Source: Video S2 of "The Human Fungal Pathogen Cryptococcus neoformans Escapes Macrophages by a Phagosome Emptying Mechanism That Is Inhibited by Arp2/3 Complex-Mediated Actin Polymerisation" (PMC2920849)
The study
The authors let macrophages take up the fungal pathogen Cryptococcus neoformans, a yeast already known to be able to leave its host cell without lysing it. They film the infected cells and ask how the macrophage's actin cytoskeleton behaves around the phagosomes (the compartments holding the yeast), and whether this has any bearing on the yeast leaving.

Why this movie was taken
It is part of the basic description, made by confocal time lapse for a closer view than wide-field imaging gives. The cells are RAW mouse macrophage-like cells stably expressing actin-GFP, given antibody-opsonised live cryptococci; no actin drug is mentioned. Left: transmitted light. Right: actin-GFP (white, brighter where there is more actin). Both show a single optical slice from a z-stack, so material moving above or below this plane is not seen. Frames are 30 s apart; 38 frames, so about 18 min if none is skipped. No clock or scale bar is printed.

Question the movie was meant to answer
How is actin distributed in and around a phagosome containing Cryptococcus, and does this change over time, and if so where and how fast?

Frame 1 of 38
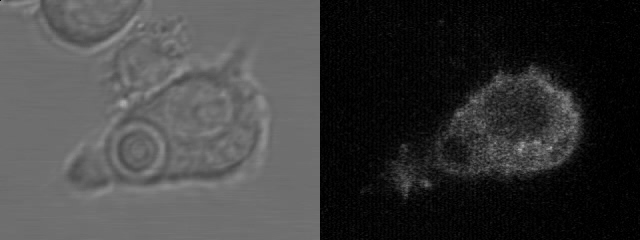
The macrophage holds one swallowed cryptococcus in a phagosome whose membrane carries no obvious actin coat at this moment. The yeast, ringed by its thick wall and probably some capsule, sits where the cell body narrows toward a protrusion. In the actin-GFP slice the same place is a dark hole, because the phagosome excludes host cytoplasm, and its rim is no brighter than the cytosol around it.

Actin-GFP labels both free subunits and filaments, so the diffuse haze is largely unpolymerised actin, while local brightening suggests filament assembly. The larger dim region is the nucleus. Actin is modestly enriched along the cortex, in the protrusion beyond the yeast, which is probably a ruffling or adhesive edge, and in a few puncta beneath the nucleus, away from the phagosome, perhaps on vesicles or other small actin structures.

In phagocytosis generally, antibody on the yeast engages Fc receptors, Arp2/3-driven actin builds the engulfing cup, and that actin is then shed as the phagosome matures. This cell appears to be past that stage. Cryptococcus can survive inside and later leave without killing its host, so the experiment asks whether actin returns to the phagosome, where and how briefly. A single slice cannot exclude actin above or below this plane.

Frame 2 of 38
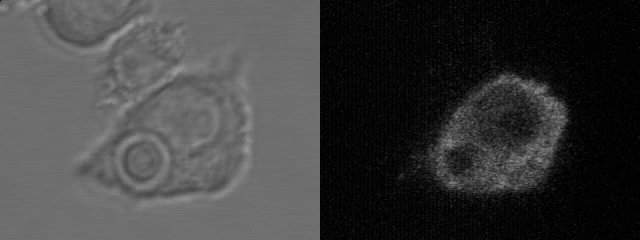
The macrophage is remodelling its edge while the phagosome stays without a distinct actin coat. Within one interval, the broad protrusion beyond the yeast has shrunk to a thin pointed tail in transmitted light, and its actin-GFP has almost gone from this slice. The opposite margin has also drawn inward, so the cell is more compact. Filament disassembly together with myosin-driven retraction would probably do this in 30 s, although part of the protrusion may simply have left the focal plane.

The phagosome has been carried along with the cell body and now appears as a sharper dark hole enclosed by cytoplasm. Its outward-facing side is slightly brighter, but there the phagosome lies close to the plasma membrane, so cortical actin explains this as well as assembly on the phagosome would. The puncta beneath the nucleus are no longer evident, so they were short-lived or have moved out of the slice.

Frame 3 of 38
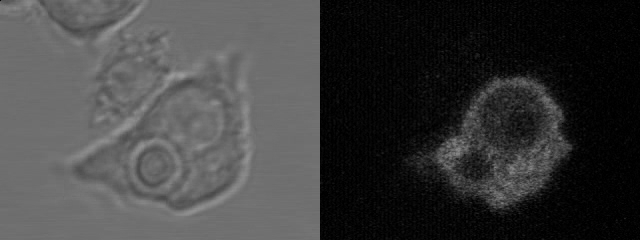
The macrophage is pushing its protrusion out again while the phagosome shifts inward, still without a distinct actin coat. In transmitted light the thin tail has broadened into a wedge, and the yeast now sits deeper in the cell body. Actin-GFP is brightest in the cytoplasm between the phagosome and the protrusion. This patch is broad and extends to the cell edge rather than tracing the phagosome's rim, so it probably reflects cortical assembly feeding the protrusion, or simply thicker cytoplasm there. A brief patch on the phagosome's outward side cannot be excluded, but the rest of its rim matches the surrounding cytosol.

The actin outline has become rounder over the nucleus and notched beside the phagosome, although the transmitted outline remains broad and angular. The slice therefore probably now lies above the thin spread margins, so part of this apparent rounding, and perhaps of the earlier actin loss from the protrusion, may come from focus rather than contraction.

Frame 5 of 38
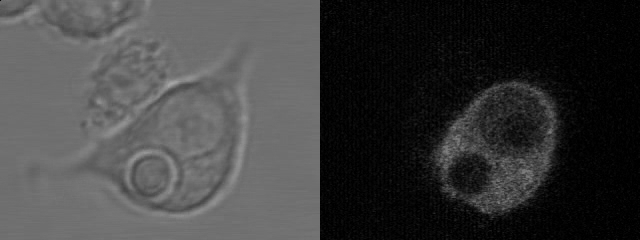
The macrophage briefly concentrates actin at its cortex beside the phagosome, then disperses it, leaving the phagosome still uncoated. Midway through the interval, the broad patch toward the protrusion has given way to one intense actin-GFP punctum between the phagosome and the base of the protrusion. It is absent 30 s later, so it lasted less than a minute in this slice. A short burst of filament assembly, perhaps at an adhesion or a small ruffle, would fit, but movement through the focal plane or a detection artefact could also explain it. It lies at the cell edge and does not spread around the phagosome.

The cell body becomes smoother and more rounded while its protrusions narrow into thin tails, probably retraction fibres still attached to the substrate. The phagosome's actin-free hole is larger and darker, probably because the slice now cuts nearer the yeast's equator, rather than because the phagosome has swollen.

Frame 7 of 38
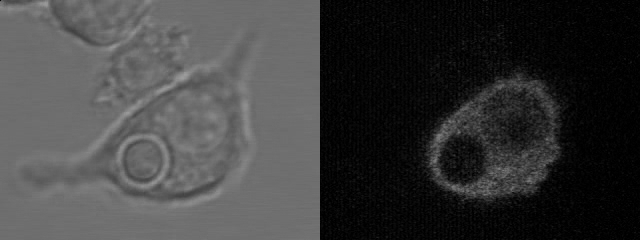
The macrophage presses the phagosome against its cortex at the base of the protrusion, and a thin actin-rich band now separates the yeast from the outside. The phagosome moves outward mainly in the first 30 s, then holds its place. The actin-GFP crescent over its outer face is clearer, but it continues into the cortex on both sides, while the face toward the nucleus stays no brighter than cytosol. Cortical actin squeezed into a narrow layer is therefore the simplest reading. Some assembly on the phagosome membrane itself remains possible, since the two cannot be resolved where they touch.

The cell is also reshaping elsewhere. The tail beyond the phagosome thickens again, and the margin opposite it turns from smooth to irregular, probably through small ruffles. A lone actin-GFP spot appears near the tail's tip for one frame only, perhaps actin in the tail crossing the slice, or noise. The yeast keeps its size and remains inside.

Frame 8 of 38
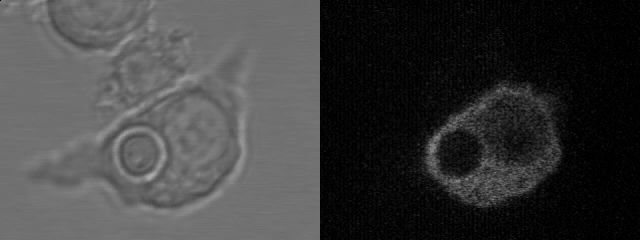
The macrophage keeps the phagosome pressed against its cortex, and actin is now more concentrated over the yeast's outer face. The phagosome has slid sideways along the edge, and the actin-GFP crescent facing the tail is somewhat brighter than in the previous frame and brighter than the cortex around most of the cell. Squeezed cytosol alone should not brighten a thin layer, so this favours filaments gathered there. They could belong to the cortex, to the phagosome membrane, or to both. The crescent still merges with the cortex on either side, and the face toward the nucleus carries only cytosol-level signal, so there is no enclosing actin coat. One modestly brighter frame is not yet a burst of assembly.

The cell body is also shifting: cytoplasm bulges out on the side of the phagosome away from its new position, the ruffled margin beyond the nucleus has smoothed, and the tail's base has broadened. Ordinary cortical remodelling probably moves the phagosome as the cell changes shape. The yeast remains inside.

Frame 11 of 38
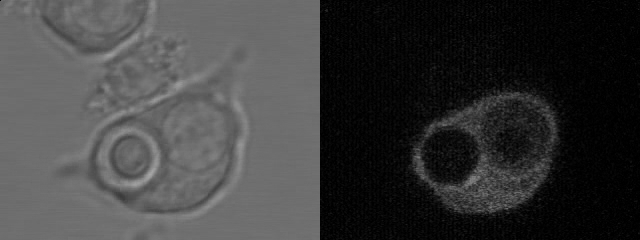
The phagosome abruptly widens and, in the same 30 s, gains a small actin patch on the side facing the deep cytoplasm, the first local enrichment on its rim that the cortex cannot explain. In this last frame, a short actin-GFP arc hugs the yeast's compartment beside the cytoplasm below the nucleus, brighter than the cytosol behind it. It was absent 30 s earlier, so filaments have probably begun assembling on or against the phagosome membrane, though cytoplasm compressed there or one noisy frame could mimic this. Most of the rim remains uncoated.

The clear halo around the yeast in transmitted light, steady in size until now, broadens by about 13% at its outer edge, and the actin-free hole goes from about the yeast's own width to about a quarter wider. The yeast's outline, the nucleus and the neighbouring debris hardly change, so real swelling of the phagosome, probably by fluid or membrane entering it, is likelier than a focal shift alone. A slice nearer the equator could still exaggerate it.

The earlier outer crescent does not build into a coat: it loosens into a broad, diffuse band as the margin bulges toward the tail, then thins again, with a bright spot left near the tail's base. The tail itself withdraws to a short stub.

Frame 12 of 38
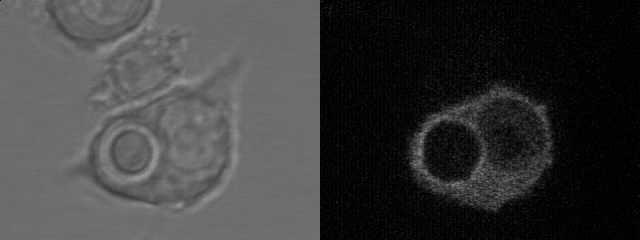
The small actin patch on the phagosome's deep side disperses within one interval, while actin gathers in a thicker layer over the yeast's outer face. Where the short arc stood, actin-GFP has fallen back almost to cytosol level. If it was real assembly, it turned over in under a minute in this slice. The actin-free hole keeps its width, so a focal shift is a less obvious explanation for the loss, though still possible.

Over the outer face, the plasma membrane has moved slightly away from the phagosome and the band between them has widened and brightened, extending toward the side near the neighbouring cell debris. Cytosol flowing in would widen it; brightness above the deep cytoplasm favours added filaments, cortical or phagosomal. A faint rim now also separates phagosome from nucleus, but it is only about as bright as cytosol, so the apparent ring is not yet a convincing coat.

Elsewhere, the macrophage pushes out a small point below the nucleus and a bump beside it, probably minor ruffles.

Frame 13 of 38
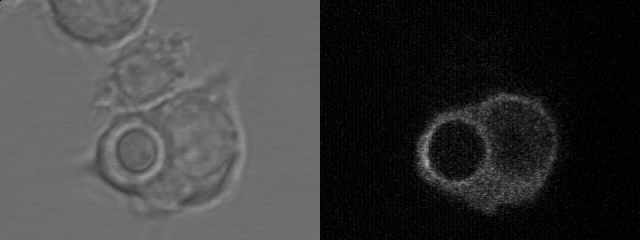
The macrophage concentrates actin against the phagosome's outer face, and this is now the best candidate for assembly on the phagosome itself. The band that was broad and diffuse 30 s ago has narrowed into a brighter actin-GFP arc. Its strongest stretch, on the side toward the old tail, lies along the inner edge, hugging the actin-free hole, with dimmer signal outside it. Deep cytoplasm has not brightened, so filament assembly or gathering is likelier than a general rise in signal. Cortex compressed against the phagosome could still contribute, and the rest of the rim, including the side toward the nucleus, stays near cytosol level. This is a partial arc, not a coat.

The cell also moulds more tightly around the yeast: its margin dips between phagosome and nucleus, so the phagosome sits in its own lobe. Cortical tension could produce this and press the arc thin. A small ruffle or bleb bulges below, but the yeast remains enclosed.

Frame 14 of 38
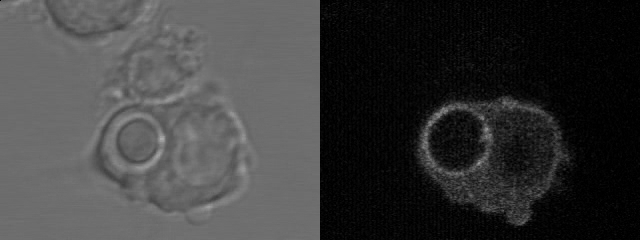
The macrophage now surrounds the phagosome with an almost continuous actin shell, the first convincing sign in this movie of filaments assembling on the phagosome itself. Within 30 s, actin-GFP has risen along the nuclear side, in uneven patches brighter than the deep cytosol, and a distinct rim also marks the face toward the cytoplasm below. Neither face borders the plasma membrane, so cortex cannot explain them. The hole is about the same size and the cytosol has not brightened, which argues against a large focal shift, although cytoplasm squeezed against the nucleus may add some signal.

The brightest stretch of the earlier outer arc has dimmed as the rest of the rim gained, so actin is redistributing around the phagosome, probably by new nucleation at the membrane rather than by sliding of the old arc. The shell remains patchy, and the yeast is still enclosed.

Below the nucleus, the small bulge has grown into a rounded, actin-containing knob, probably a bleb or ruffle.

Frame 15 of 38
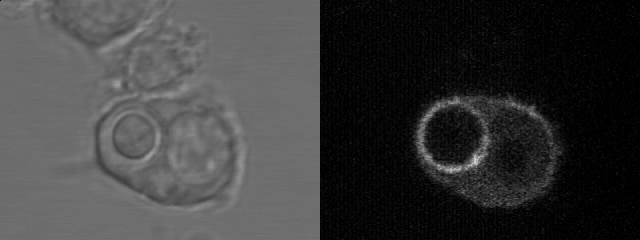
The phagosome's actin shell strengthens into a nearly continuous ring, so filaments are probably still assembling on its membrane. Actin-GFP rises most on the face toward the deep cytoplasm, where the rim was only distinct 30 s ago and is now the brightest stretch, ending in an intense patch near the nucleus. No plasma membrane lies there, and the cytosol just behind has not brightened, so neither cortex nor a general rise in signal explains it.

Meanwhile the bright patches midway along the nuclear side fade and the upper nuclear side stays thin. The coat is therefore uneven and its peak has moved within one interval, through either local nucleation and disassembly or travel along the membrane; 30 s sampling cannot separate these. The yeast remains enclosed, and the actin-free hole keeps roughly its size, with no sign of squeezing.

The knob below the nucleus has gone from the slice and the margin there is smooth, consistent with a retracted bleb or ruffle, although a small focal shift may contribute.

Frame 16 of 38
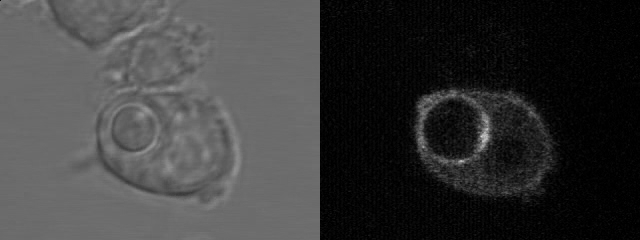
The phagosome's actin shell is already being remodelled: filaments are lost from the face toward the deep cytoplasm while they build up facing the nucleus. The deep face, the brightest stretch 30 s ago, has thinned to a faint rim with one small bright spot, and actin-GFP now peaks in a thick crescent beside the nucleus. Cytosol there has not brightened, and no plasma membrane lies nearby, so this is probably phagosomal actin turning over within about 30 s. Whether filaments disassemble in one place and nucleate in another, or the intense patch near the nucleus spreads along the membrane, cannot be resolved. A tilt of the membrane in the slice could thicken the crescent somewhat.

The outer arc also dims and broadens, as cytoplasm fills a blunt corner between phagosome and plasma membrane; here rim and cortex become easier to tell apart. The yeast remains enclosed, in a hole of similar size. At the far margin beyond the nucleus, the macrophage raises a small ruffle or bleb.

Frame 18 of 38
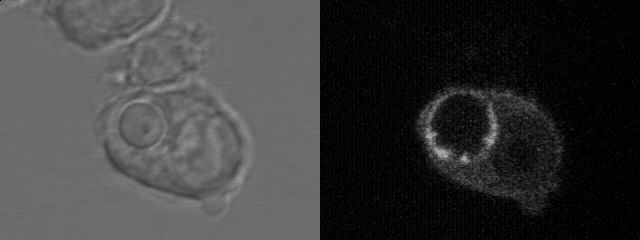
The phagosome's actin shell rebuilds on its deep face, then breaks into separate clumps, so the shell is still turning over rather than settling into a stable coat. In the first 30 s, actin-GFP returns as a thick arc along the deep face and onto the lower outer side, while the nuclear crescent thins and becomes patchy. By the next frame, that arc has split into a few intense foci, with stretches between them near cytosol level. Uneven filament nucleation and disassembly would fit; contraction pulling the network into clumps is a less certain alternative. Some foci bulge into the actin-free hole, perhaps because the phagosome membrane is locally indented.

Dimmer cytoplasm now separates much of the outer rim from the cortex, strengthening the case that this side carries phagosomal actin. A slight focal shift may contribute, since the cortex also looks softer. The yeast remains enclosed.

Below the nucleus, the macrophage extends a rounded bleb-like knob with only diffuse actin-GFP, while the old tail fades from view.

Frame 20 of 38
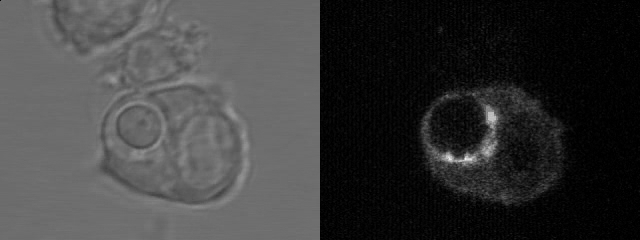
The phagosome's actin shell closes its gaps, then shifts toward the deep and nuclear faces, so the earlier clumping was not the start of its disappearance. In the first 30 s, actin-GFP fills in between the foci to make a thick, continuous deep arc that joins the rim beside the nucleus. By the next frame, filaments are concentrated in two foci on that arc, a clump where it meets the nuclear side and a new intense patch higher up that side, while the outer rim has become thin and dim. The new patch's blocky outline makes its exact shape and intensity unreliable.

Local nucleation with disassembly elsewhere probably explains this redistribution; filaments moving along the membrane could contribute. The two deep foci project into the actin-free hole, again suggesting small membrane indentations, but the hole as a whole is not squeezed and the yeast remains inside.

The macrophage also withdraws its bleb-like knob, first to a blunt corner and then to a rounded margin, with no comparable actin build-up there.

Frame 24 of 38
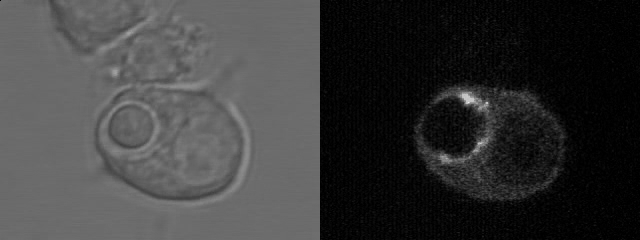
The phagosome's actin keeps turning over, and its densest patch now shifts in one consistent direction around the membrane. In the first 30 s the patch high on the nuclear side disappears, leaving clumps on the deep face toward the outer side. The peak then appears as a thick arc from the deep face to the lower nuclear side, next as a band along the nuclear side, and finally as a compact patch near the margin facing the neighbouring debris, where cortex may contribute. That is roughly half the circumference in 90 s.

A travelling wave of assembly and disassembly fits the peak, but it is not the whole pattern, because actin-GFP also builds behind it. While the nuclear band is brightest, a thin rim returns on the outer and deep-outer sides, where it had faded 30 s before. In the last frame the lower nuclear and deep-outer stretches still stand at two to three times cytosol. Several sites are therefore active at once, and 30 s sampling cannot exclude separate flashes or actin moving through the slice.

The membrane looks briefly flattened beneath the nuclear band, perhaps pushed by actin, yet the yeast stays enclosed. The macrophage's margin becomes a smoother oval, without matching cortical flashes, so the dynamics remain concentrated at the phagosome.

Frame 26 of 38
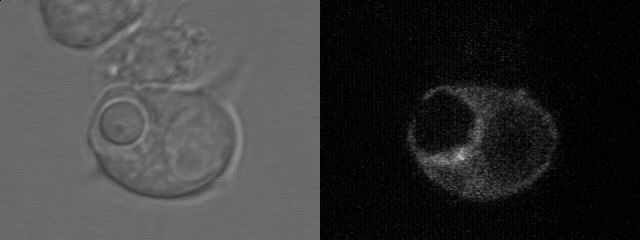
The phagosome starts another burst of actin assembly on its outer-deep side while the previous one dies away. In the first 30 s the patch facing the debris breaks into dimmer clumps, and an intense patch appears where the deep face meets the cortex, with a thinner arc running from it along the deep face to the lower nuclear side. A fainter clump already marked that spot and the outer side between the two stayed dim, so renewed assembly there is likelier than one patch travelling around in this slice.

Over the next 30 s this patch fades, the debris-facing clumps disperse, and actin-GFP forms a broader, dimmer band along the deep face, peaking toward the nucleus. That shift follows the direction of the earlier circuit, so a wave could be starting around again, although one step is weak evidence.

The phagosome boundary looks flattened beneath this band, perhaps pushed by the actin or by tension. The actin-free hole also widens by about a tenth in the last 30 s while the yeast's outline keeps its size, so the phagosome may be getting roomier, though a focal shift could contribute. The yeast stays round and enclosed, and the phagosome still abuts the outer cortex, where little actin now remains.

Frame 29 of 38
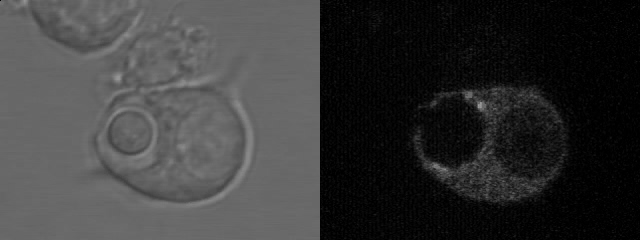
The phagosome's actin burst moves on around the membrane as it did in the earlier circuit, then a fresh one starts where the last began. In the first 30 s, actin-GFP leaves the deep face and forms a band along the nuclear side, extending the same direction of travel. By the next frame that band has faded to little above cytosol, and an intense arc has reappeared where the deep face meets the cortex, about 90 s after the previous patch there. This supports repeated assembly from a favoured site, probably spreading as a wave.

The last step fits less well: the arc dims almost in place, while two compact foci appear near the debris-facing end of the nuclear side. They suggest separate flashes, although their blocky outlines make shape and brightness unreliable.

The phagosome's deep boundary rounds again once the thick band leaves, consistent with actin pushing there. The actin-free hole widens steadily, by about 12% in diameter over these 90 s, and a gap opens between the yeast and the cytoplasm in transmitted light. The yeast's outline and the nucleus change little, so the phagosome is probably enlarging as its actin thins; a changed slice level cannot be ruled out. The yeast remains enclosed.

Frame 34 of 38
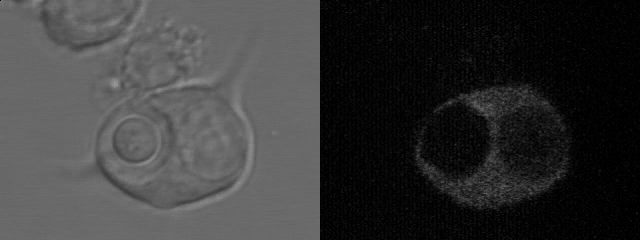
The phagosome loses most of its actin shell over these two and a half minutes, and its last flashes stay weak and local. In the first 30 s, the arc where the deep face meets the cortex fades and the two foci toward the debris blur. One focus briefly sharpens again on the upper nuclear side, then loosens into a broad patch. A small, faint spot and thin rim then appear on the deep face but are gone by the last frame, leaving mostly cytosol-level signal apart from slight enrichment at the upper nuclear corner.

Disassembly probably now outpaces nucleation. Bleaching may dim everything, but the rim has also lost contrast against the cytosol, so it is not the whole explanation. The last deep arc did not travel along the nuclear side, which weakens my idea of a regularly repeating wave.

The phagosome meanwhile widens a little further, to about one and a half times the yeast's width, and the yeast now sits in a clear space visible in transmitted light. Loss of a restraining shell, or continued fluid entry, could allow this; the movie cannot separate them. The yeast remains enclosed, so this prolonged actin episode, about eight minutes long, has subsided without expulsion. The slice cannot exclude actin persisting above or below.

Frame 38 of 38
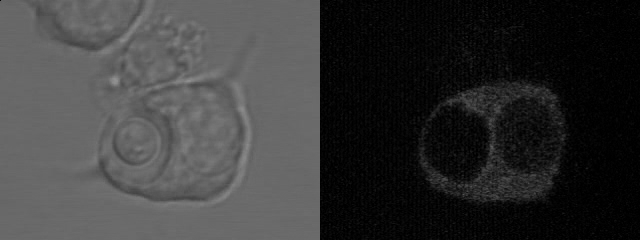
The phagosome has returned to its uncoated state, and no new burst of actin assembly takes hold over the last two minutes. Its rim stays near cytosol level in actin-GFP. The weak enrichment at the upper nuclear corner disperses, and a tiny spot on the lower nuclear side appears in one frame only, too little to count as a flash. The final bright line beside the nucleus is cytoplasm narrowed between two compartments, perhaps with a few filaments. Since cytosolic signal persists, actin has probably disassembled into the soluble pool, although some bleaching is possible.

The macrophage still remodels its edge: the pointed margin below flattens and the side beyond the nucleus squares off. Softer yeast edges suggest a small focal shift.

In this slice, then, phagosomal actin formed patchy, shifting flashes lasting roughly 30–90 s, then stopped without expulsion. They might help confine the yeast or be failed attempts to push it out; only perturbing actin could distinguish these.

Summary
The macrophage holds one cryptococcus in a phagosome that starts without an actin coat, so the actin of uptake had probably already been shed. Over the first 5 minutes the cell withdraws its protrusion and presses the phagosome against its cortex, where cortical and phagosomal actin cannot be separated. At about 5 min the phagosome abruptly widens, and a brief deep-side patch in the same frame may be the first assembly on it. A shell encloses most of the compartment by 6.5 min and strengthens at 7 min.

The shell then keeps changing, probably through local nucleation and disassembly: arcs break into foci, refill and shift between faces. From about 10 to 11.5 min the peak moves roughly halfway round the membrane, while other stretches also brighten. New bursts appear at about 12 and 13.5 min where the deep face meets the cortex. Actin then declines from about 14.5 min, and by 16.5 to 18.5 min the rim is near cytosol level. From 12 to 15.5 min the phagosome widens again. The yeast remains inside throughout.

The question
Phagosomal actin is transient and uneven. The phagosome is uncoated in frames 1–7, ambiguous at its outer face in frames 8–13, enclosed by a patchy shell in frames 14–20, marked by shifting patches in frames 21–29, touched only by weak local flashes in frames 30–33, and largely bare by frames 34–38. At its brightest the rim reaches about four times cytosol. Individual patches change within 30 s and last roughly 30–90 s, within an episode of about eight minutes. The deep and nuclear faces give the clearest evidence, because no plasma membrane lies there.

The movie answers clearly that actin changes, and where in this slice. It answers only partly how fast and by what route, given 30 s sampling and one plane. The companion three-dimensional movie, apparently of the same cell, shows flashing start and subside at similar times through the volume, with a few late spots, so the on-off course is not just focus. One cell without expulsion or perturbation cannot show whether actin affects escape; other work reports that host actin polymerisation suppresses expulsion (PMC5900056).

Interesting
First, bursts restart at one phagosome–cortex junction, and one peak travels around the membrane. This could mean a favoured nucleation site and an excitable wave. Confidence is moderate for the site and low for the wave, since other stretches brighten behind it and the last burst did not travel. Fast volumetric imaging with Arp2/3 and WASP reporters would test it.

Second, the phagosome enlarges in two steps while the yeast's outline changes little. The first, between frames 10 and 11, comes about 90 s before the shell and shows in transmitted light as a suddenly broader halo. The second, over frames 25–32, takes the hole from about 1.2 to 1.55 times the yeast's width as flashing fades. Swelling might follow membrane leakage and trigger assembly: in the companion dextran movie, a phagosome widens and loses its dextran as actin lights up. Confidence is moderate for enlargement, low for cause. Earlier growth of the hole, before frame 10, is probably slice level. Dextran and actin imaged together in three dimensions, at shorter intervals, would show the order.

Third, cytosolic actin-GFP falls by about a fifth as swelling and the shell begin (frames 11–14), then changes little until about frame 28. Phagosomal assembly may draw on the shared pool. However, the signal does not recover when flashing stops and is dimmer at the end (frame 38) than during it (frame 24), as bleaching would give. Confidence is low; whole-cell quantification with a volume reporter and a separate filament probe would test it.

